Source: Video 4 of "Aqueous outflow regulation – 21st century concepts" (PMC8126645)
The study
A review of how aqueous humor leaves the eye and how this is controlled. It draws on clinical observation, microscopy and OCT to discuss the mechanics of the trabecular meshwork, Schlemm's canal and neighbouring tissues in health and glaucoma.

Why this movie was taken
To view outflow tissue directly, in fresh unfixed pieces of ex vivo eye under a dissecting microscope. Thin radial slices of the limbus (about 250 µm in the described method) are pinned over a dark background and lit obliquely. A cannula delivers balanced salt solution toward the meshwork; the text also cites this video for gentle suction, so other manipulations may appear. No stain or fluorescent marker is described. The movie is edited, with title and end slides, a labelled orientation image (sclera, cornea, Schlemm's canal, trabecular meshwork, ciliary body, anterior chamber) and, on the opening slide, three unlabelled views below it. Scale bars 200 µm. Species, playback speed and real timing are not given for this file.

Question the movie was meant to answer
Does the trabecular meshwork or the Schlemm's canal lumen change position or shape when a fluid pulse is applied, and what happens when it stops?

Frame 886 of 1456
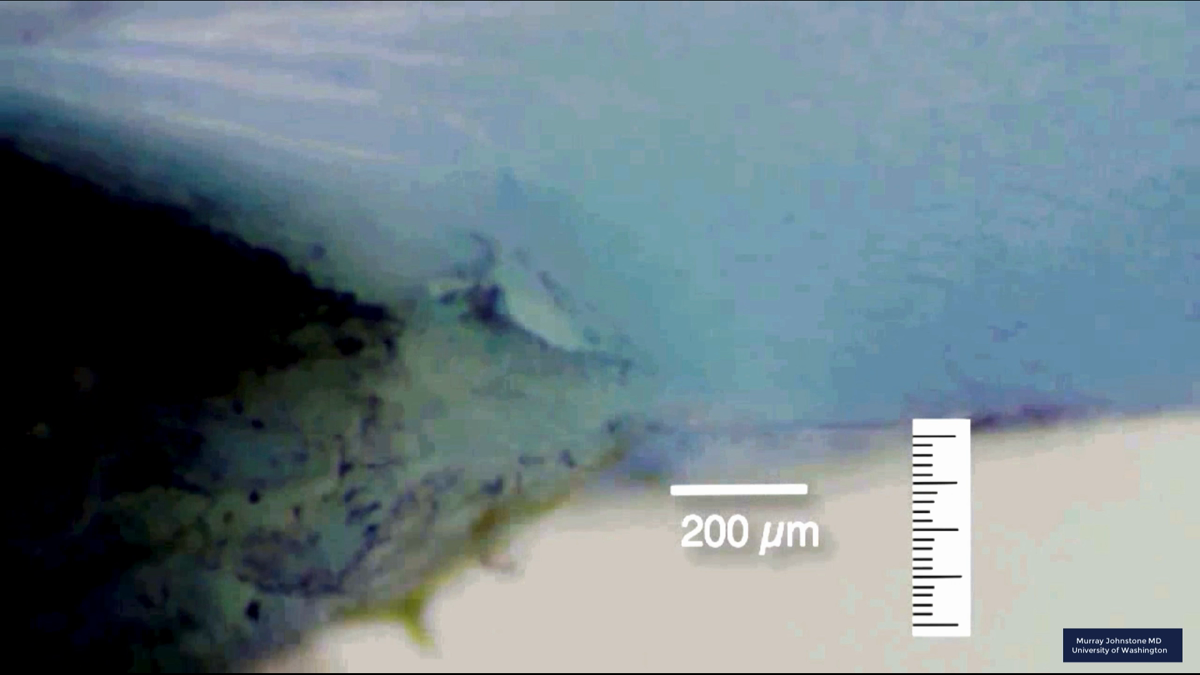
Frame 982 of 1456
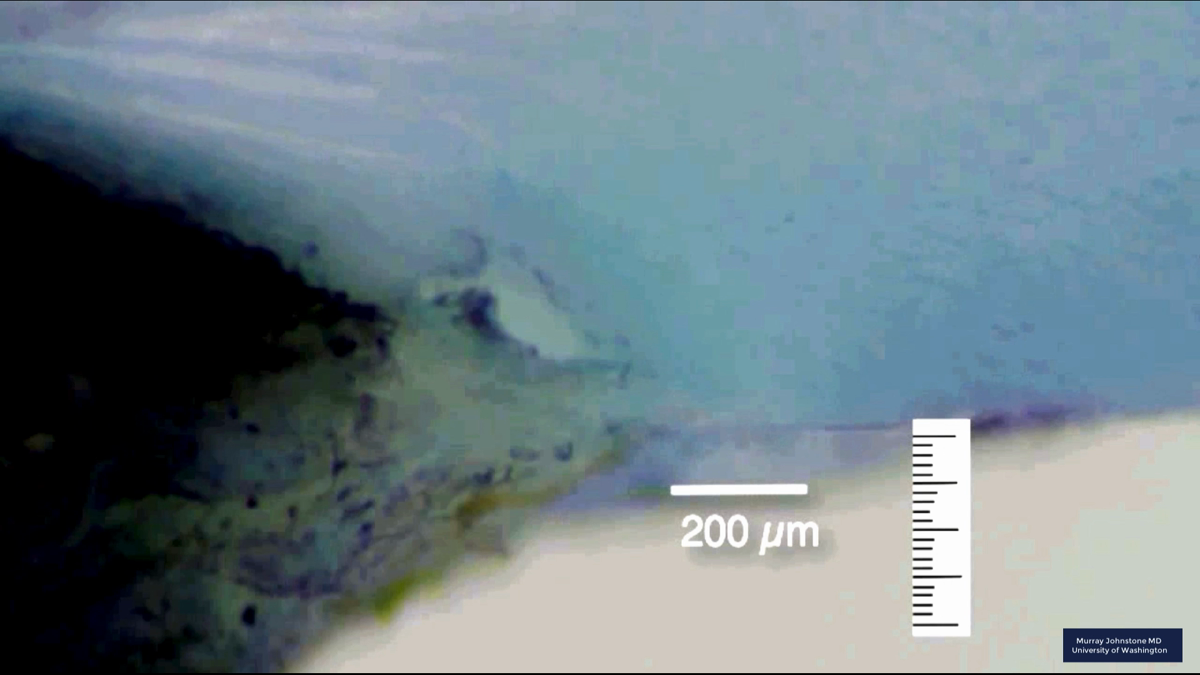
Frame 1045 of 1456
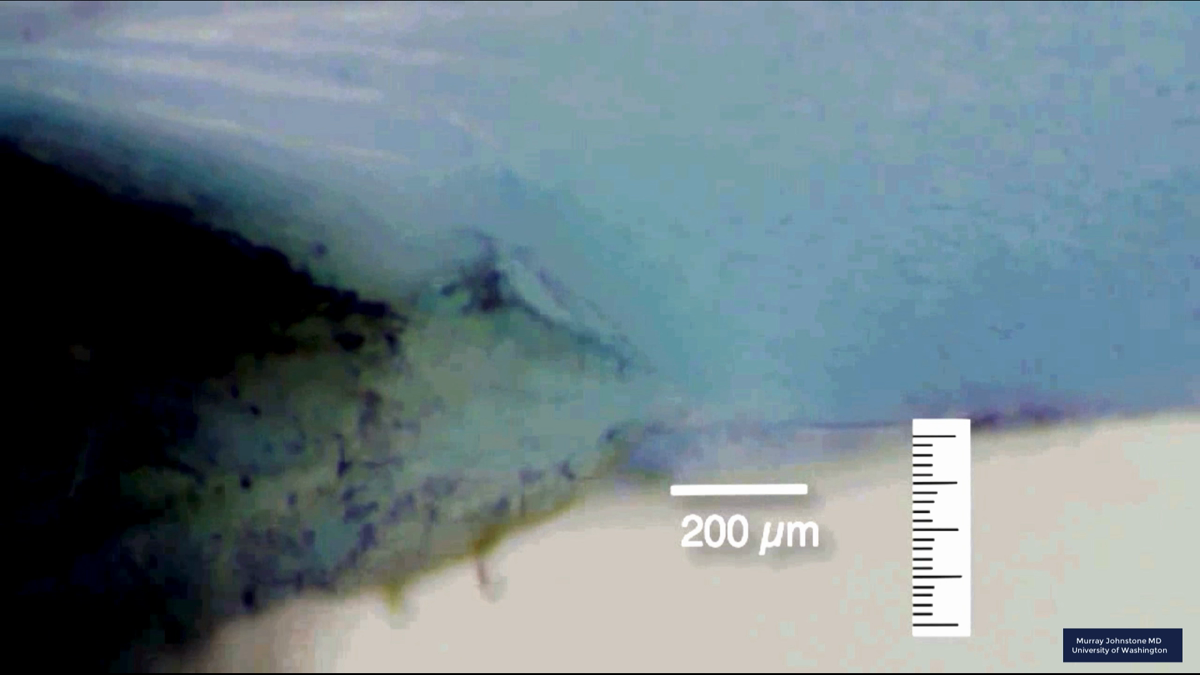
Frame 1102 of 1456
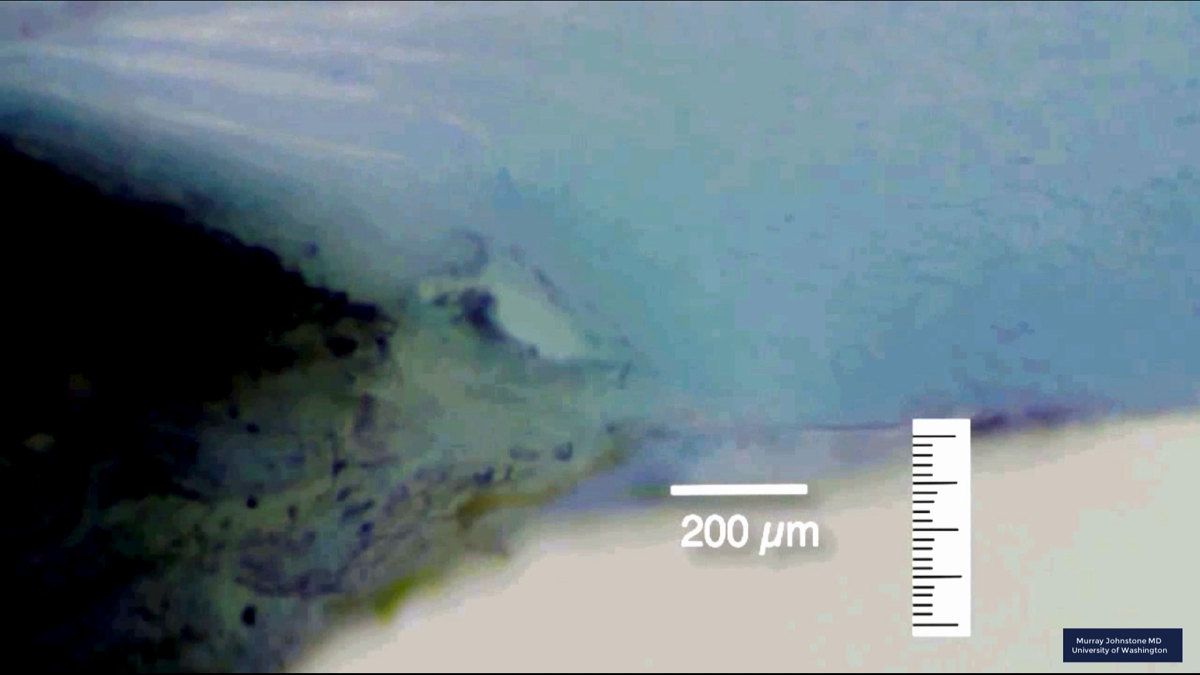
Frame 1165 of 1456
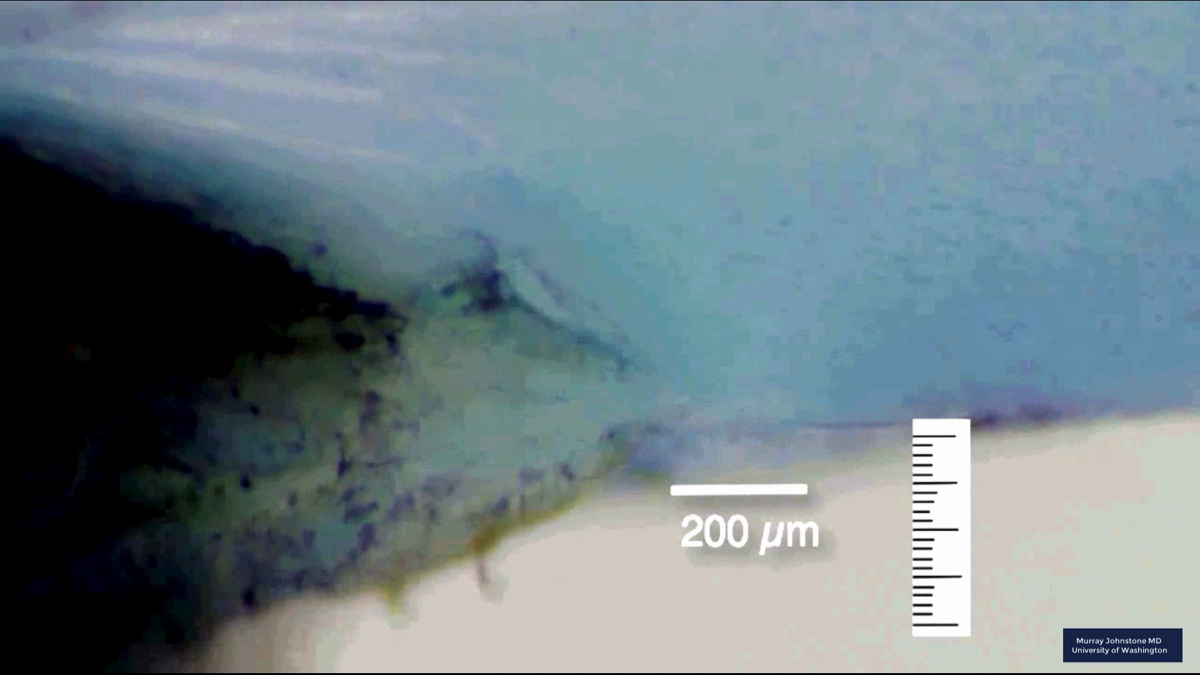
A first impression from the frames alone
The meshwork face widens as its inner wall moves into the canal. Seen: the inner wall moves outward about 60-70 µm while the brown chamber-side rim moves about 40-50 µm the other way, so the tissue between them widens; the outer wall shifts no more than about 15 µm. A sheet pushed from the chamber should move as a body or be compressed, so simple bowing does not explain this. Inference: fluid may inflate the spaces between beams, so that the juxtacanalicular and uveal sides separate, which would make distension of the tissue part of the canal's closure. The main rival is tilt, which exposes a different depth of a slice about 250 µm thick; blurred deeper tissue recedes as the rim advances.

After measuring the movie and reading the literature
Eye drain tissue widens as its canal closes
In one fresh slice of eye, the spongy drainage tissue became roughly 30-85% wider between the outflow canal and pigment grains near the eye's inner surface as the canal closed, which fits its pores opening up, although folding or tilting of the cut slice has not been ruled out.

What cannot be tested comes first: there is one specimen, no depth information and no labelled pressure, so swelling cannot be separated from a soft edge uncurling. The live part of the movie is six near-still images looped every 120 frames with an abrupt reset: one deformation, no usable timing, no repeats.

The trabecular meshwork is a stack of perforated sheets between the front chamber and Schlemm's canal. The first reader saw its cut face widen as the inner wall entered the canal. That is seen. In the outer band 16 of 16 tracked patches move outward, in the inner band 15 of 15 move toward the chamber, and 75 of 75 pairs move apart, by x1.28 to x1.85 (patches overlap). In the central column the wall moves about 65 um outward, granules about 47 um and the rim about 56 um the other way. Wall-to-granule spacing goes from 175 to 287 um: x1.33 near the wall, x1.86 in the middle, x1.10 between granules and rim. The middle split rests on three patches, and one separate streak track disagreed but failed its return test. The reader's refutation, constant granule spacing, fails; no single new strip appears at the rim.

Tilt is partly real. The deep edge of the cornea moves 22 px while its surface line stays, and there are small opposite sideways shifts. With 250 um thickness assumed this gives about 4-14% widening, below every measured pair. Uncurling, or the ciliary body being displaced by the pale object at lower left, remains possible; Fig. 10 shows ciliary tension fanning the sheets apart, but with the canal opening.

In an infusion clip from another preparation (supplement 5) the tissue widens by 23-26 px in 5 of 9 columns; the other four show no clear change, probably because the wall edge is not found there. The rim there moves 1.5-3 px the same way as the wall. So widening has limited support outside this movie, and opposite rim motion has none.

Swelling by fluid is inferred, and largely expected. The source's text and Figs 8 and 21 say that with pressure the spaces between sheets and beside the canal enlarge while the canal narrows; PMC9099151 says distention enlarges the intertrabecular spaces. Left as new are same-sample numbers from one specimen, with the stretch largest in the middle rather than beside the canal, and a rim motion that did not repeat. Depth-resolved OCT of granules under known pressure would decide.

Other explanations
1) Whole-slice tilt alone: about 5%. FOR: the blurred deep edge of the cornea moves up 22 px at x=840 (485->463) while its surface line stays almost still, plus the sideways shifts above. AGAINST: with 250 um thickness assumed, that is about 20 to 12 degrees, worth about 4% widening; the deep-edge shift at x=620 gives about 14% (my arithmetic). The smallest pair ratio is x1.28, and a rigid tilt would not give x1.33, x1.86 and x1.10.
2) Local curling or infolding of the soft cut face that flattens out: about 25%. FOR: rim and filaments look folded and blurred in A and hang free in F; expansion sits in the least textured band. AGAINST: a 60% gain needs about 50 degrees of starting slope; the infusion clip shows lamellae arching apart. Not excluded.
3) Mechanical displacement of the ciliary body by a cannula or jet, or suction: about 15%. FOR: a pale structure enters at lower left in D-F and much of the dark left-hand ciliary tissue moves outward; Fig. 10 shows ciliary tension alone fans the lamellae apart. AGAINST: in Fig. 10 fanning goes with canal opening, here with closure.
4) Compression noise or tracking error: <2%; 0 of 31 patches in the two bands have the wrong sign.

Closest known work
The source itself (PMC8126645, opened) is nearest: Fig. 21 legend and text state the same interpretation as a model and from fixed tissue.
PMC9099151 (passages opened): 'TM distention enlarges the intertrabecular spaces'; its data are OCT of canal size under canal pressure.
PMC5272871 (passages opened): legend adapted from Johnstone & Grant 1973 shows a nearly closed canal, large juxtacanalicular space and large spaces between lamellae; fixed tissue.
PMC7926642 (passages opened): canal dilation, the reverse load; no zone spacing in the passages read.
LEFT AS NEW: only the same-sample spacing numbers, their unevenness, and opposite rim motion, in one specimen. Johnstone & Grant 1973 and Van Buskirk 1982 were not opened.

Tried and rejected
Treating loops as repeats (same stills). Phase correlation for drift: sclera zero, but cornea correlation low-quality. Affine strain fits: residuals 3-9 px, cornea edge stretch 0.91, not quoted as strain. Dense tracking inside the meshwork of supplement 5: too few patches passed the return test; replaced by edge strips, where 4 of 9 columns gave no clear widening. OCT clip in supplement 5: canal opens and collapses but the section appears to shift; thickness not measured. Searches for width or strain during a pulse: no same-sample zone measurement seen in what open-access search returned.

